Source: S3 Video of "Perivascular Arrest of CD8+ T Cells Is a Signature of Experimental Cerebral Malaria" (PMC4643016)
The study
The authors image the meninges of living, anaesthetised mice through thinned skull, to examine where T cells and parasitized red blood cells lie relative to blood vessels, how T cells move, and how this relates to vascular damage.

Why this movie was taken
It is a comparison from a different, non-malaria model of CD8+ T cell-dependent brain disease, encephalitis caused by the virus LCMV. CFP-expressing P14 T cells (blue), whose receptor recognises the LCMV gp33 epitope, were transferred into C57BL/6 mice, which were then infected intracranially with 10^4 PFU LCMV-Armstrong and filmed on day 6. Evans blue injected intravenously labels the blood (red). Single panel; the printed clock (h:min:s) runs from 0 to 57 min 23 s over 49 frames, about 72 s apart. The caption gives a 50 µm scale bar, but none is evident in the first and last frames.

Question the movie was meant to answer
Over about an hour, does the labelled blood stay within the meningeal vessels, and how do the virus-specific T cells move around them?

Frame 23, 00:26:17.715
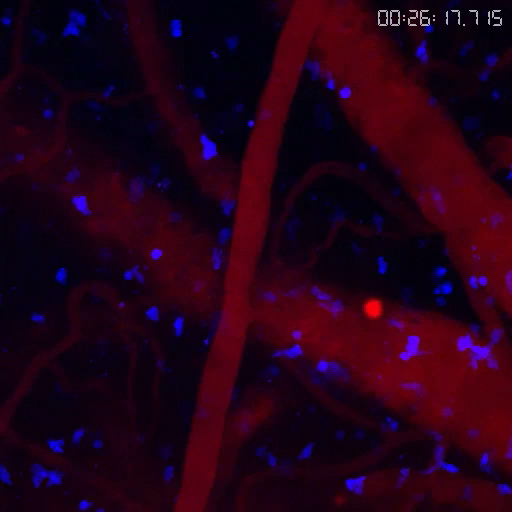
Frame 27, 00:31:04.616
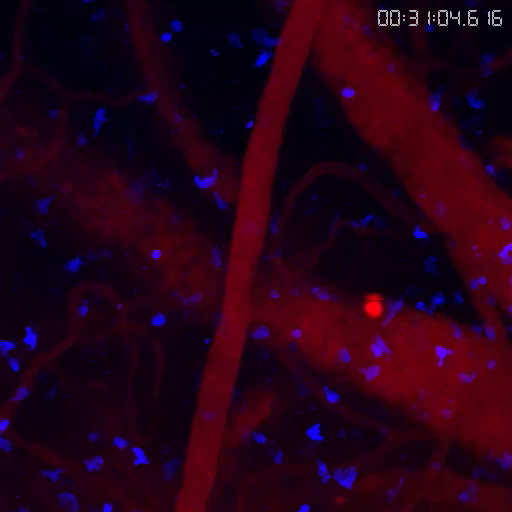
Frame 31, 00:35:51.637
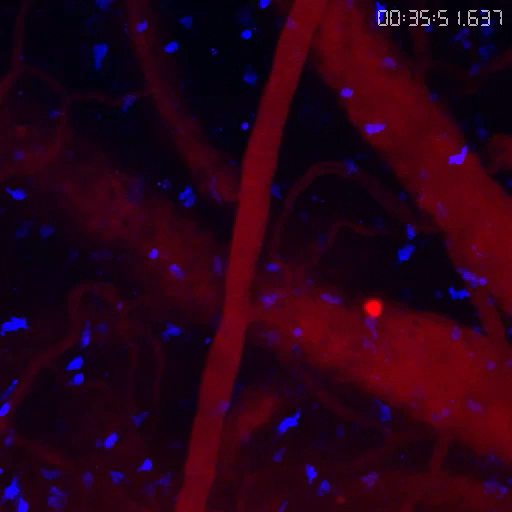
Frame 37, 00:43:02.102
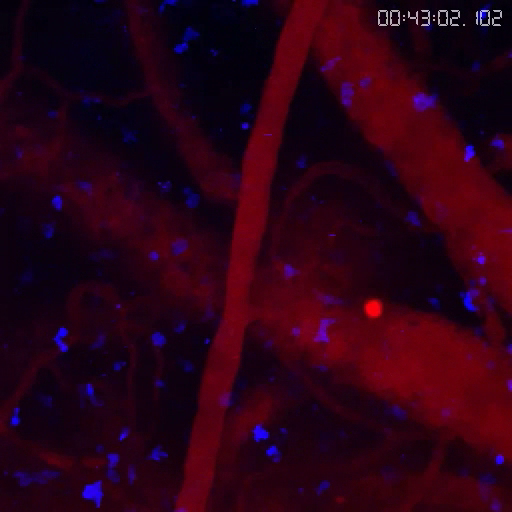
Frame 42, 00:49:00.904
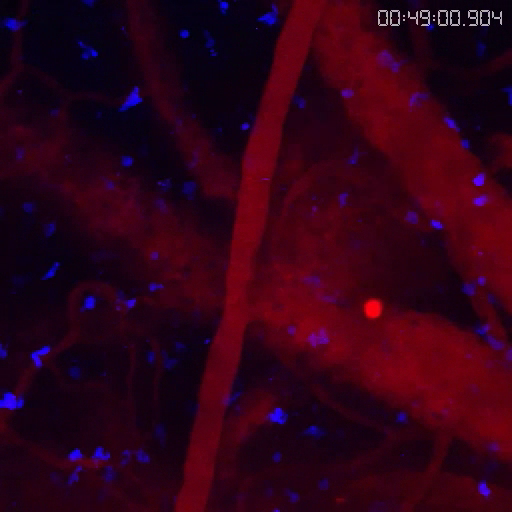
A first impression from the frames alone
One local site loses plasma retention mid-movie and spreads dye outward, without a local P14 crowd. Seen: the gap is dark for about 26 min. Haze then appears at the loop's base, grows faster after about 38 min, buries the loop's inner vessel and reaches much of the wedge by 49-51 min. The upper-left tissue stays dark and other fine vessels stay sharp during the rise. P14 cells are fewer in the wedge than at the start. Known: Evans blue marks plasma albumin, so this spread is expected if the barrier fails locally. Inference: a delayed trigger (unlabelled myeloid cells, endothelium injured earlier by T cells, or laser injury) opened one small vessel or junction. The movie catches the onset, which a single end-point dye image would miss.

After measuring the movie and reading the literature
Movie catches a small brain-surface vessel leaking
In one mouse with viral brain inflammation, dye in the blood escapes at one spot during filming, slowly at first and then faster, fills a patch of the brain's outer covering by about 50 minutes and then half clears; the authors' own caption already names this as a small haemorrhage.

What could not be tested comes first. There is one event in one LCMV movie, with no z-stack, no myeloid label and no uninfected hour-long control. The cause of the leak, and whether red cells escaped, stay open.

Evans blue binds plasma albumin, so red outside vessels should mark escaped plasma (established knowledge). The tissue wedge between three vessels stays dark for about 25 minutes. It then reddens from the base of a small loop vessel. About 9% of wedge pixels are clearly above baseline at 38 min, 43% at 43 min and 97% at 51 min, with the front moving outward. Tissue near the base departs from far wedge tissue at about 26 min. A fit with two speeds, changing at 38 min, is far better than a single onset. Mid-wedge rises about 7-fold while the adjacent vessel rises 1.3-fold, and the image does not drift.

So the first reader was right about the place, the delayed start and the speeding up. Its picture needs limits. The haze is transient, halving by 55 min, though blur in the last frames may contribute. Other tissue brightens too: the lower field rises from about 22 min as a smooth gradient, which could be a leak outside the view, tilt or focus. I therefore withdraw my claim of a second leak, and of a stationary plug there, since the bright stretch moves. P14 cells were no denser at the site when the leak began. An earlier excess at 7-13 min passes the 95th percentile for only 1 of 3 disc sizes and was chosen after looking. P14 cells become fewer everywhere, with a dimming blue channel.

None of the three other Evans blue movies opened shows such a haze by eye, but all end by 33 min, before the fast phase here began, and show malaria. They cannot exclude laser injury. Unlabelled myeloid cells and earlier T-cell damage are equally untested.

The source paper already reports the event: the S3 caption names a petechial haemorrhage at about 45 min, and S2 Fig shows another that disappears within about 6 min. Figs 1 and 2 hold no LCMV data. PMC5131904 describes vascular breakdown near T cells in malaria. What is left is the slow first phase of one bleed, part of which may be shared background. That is a minor detail, worth following only in the original stacks.

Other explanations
(a) Out-of-focus vessel or axial shift as the whole cause of the wedge haze: about 5%. Against: drift 0.3 px or less, constant edge width, a two-dimensional advancing front, fine vessels elsewhere sharp at the peak. For a part: smooth row gradient of brightening in the lower field, falling blue, blurred last frames. (b) Gain, power or dye change as main cause: about 3%; the wedge rises about 7-fold, the vessel 1.3-fold. (c) Laser or dye phototoxicity as TRIGGER (compatible with a real leak): about 20%, a judgement. The needed control, the same exposure in uninfected mice, is absent. Imaging time is confounded with disease: LCMV movies ran up to 1 h, others 15-35 min, and the fast phase here starts at 38 min, after those movies would have ended; so the lack of haze in S1, S2 and S11 says little. (d) Unlabelled myeloid cells: untested. (e) Earlier T-cell injury: untested; the P14 excess at the base is radius-dependent and post hoc. (f) A second leak in the lower left: cannot tell; the rise is a gradient without a focal source.

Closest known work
Nearest: PMC4643016 (source; passages and S2 Fig opened): the same event, named in the caption. Left over: only the measured slow-then-fast time course of this one event. PMC5131904 (opened, passages): two-photon imaging in malaria shows vascular breakdown with CD8 T cells, and occasionally leakage with myelomonocytic cells; same approach and dye, different disease, leak reported with cells present. PMC5595162 (opened, passages): protocol for imaging meninges through thinned skull; says dural vessels are relatively leaky; no leak event like this in the passages read. From memory only: Kim et al., Nature 2009, on myelomonocytic cells and vascular injury in LCMV meningitis; the title search did not return it, so it is unopened and whether it shows such onsets is unchecked.

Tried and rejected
Drift, focus or gain as full cause. Wedge-specific loss of P14 cells: field-wide. Early P14 excess at the base: 1 of 3 radii, post hoc. Second, lower-left leak: withdrawn as a claim; smooth gradient. Stationary plug in a lower-left capillary: withdrawn; the bright stretch shifts from x about 63-66 to 81-87 px between frames 37 and 47. Loss of the inner vessel rather than burial: contrast of its horizontal part falls from 16 to 1-3 while the outer top recovers to 21, but a projection can hide it: undecided. Automatic haze score in S1, S11: rises late, confounded by view shift and first frames that are brighter.

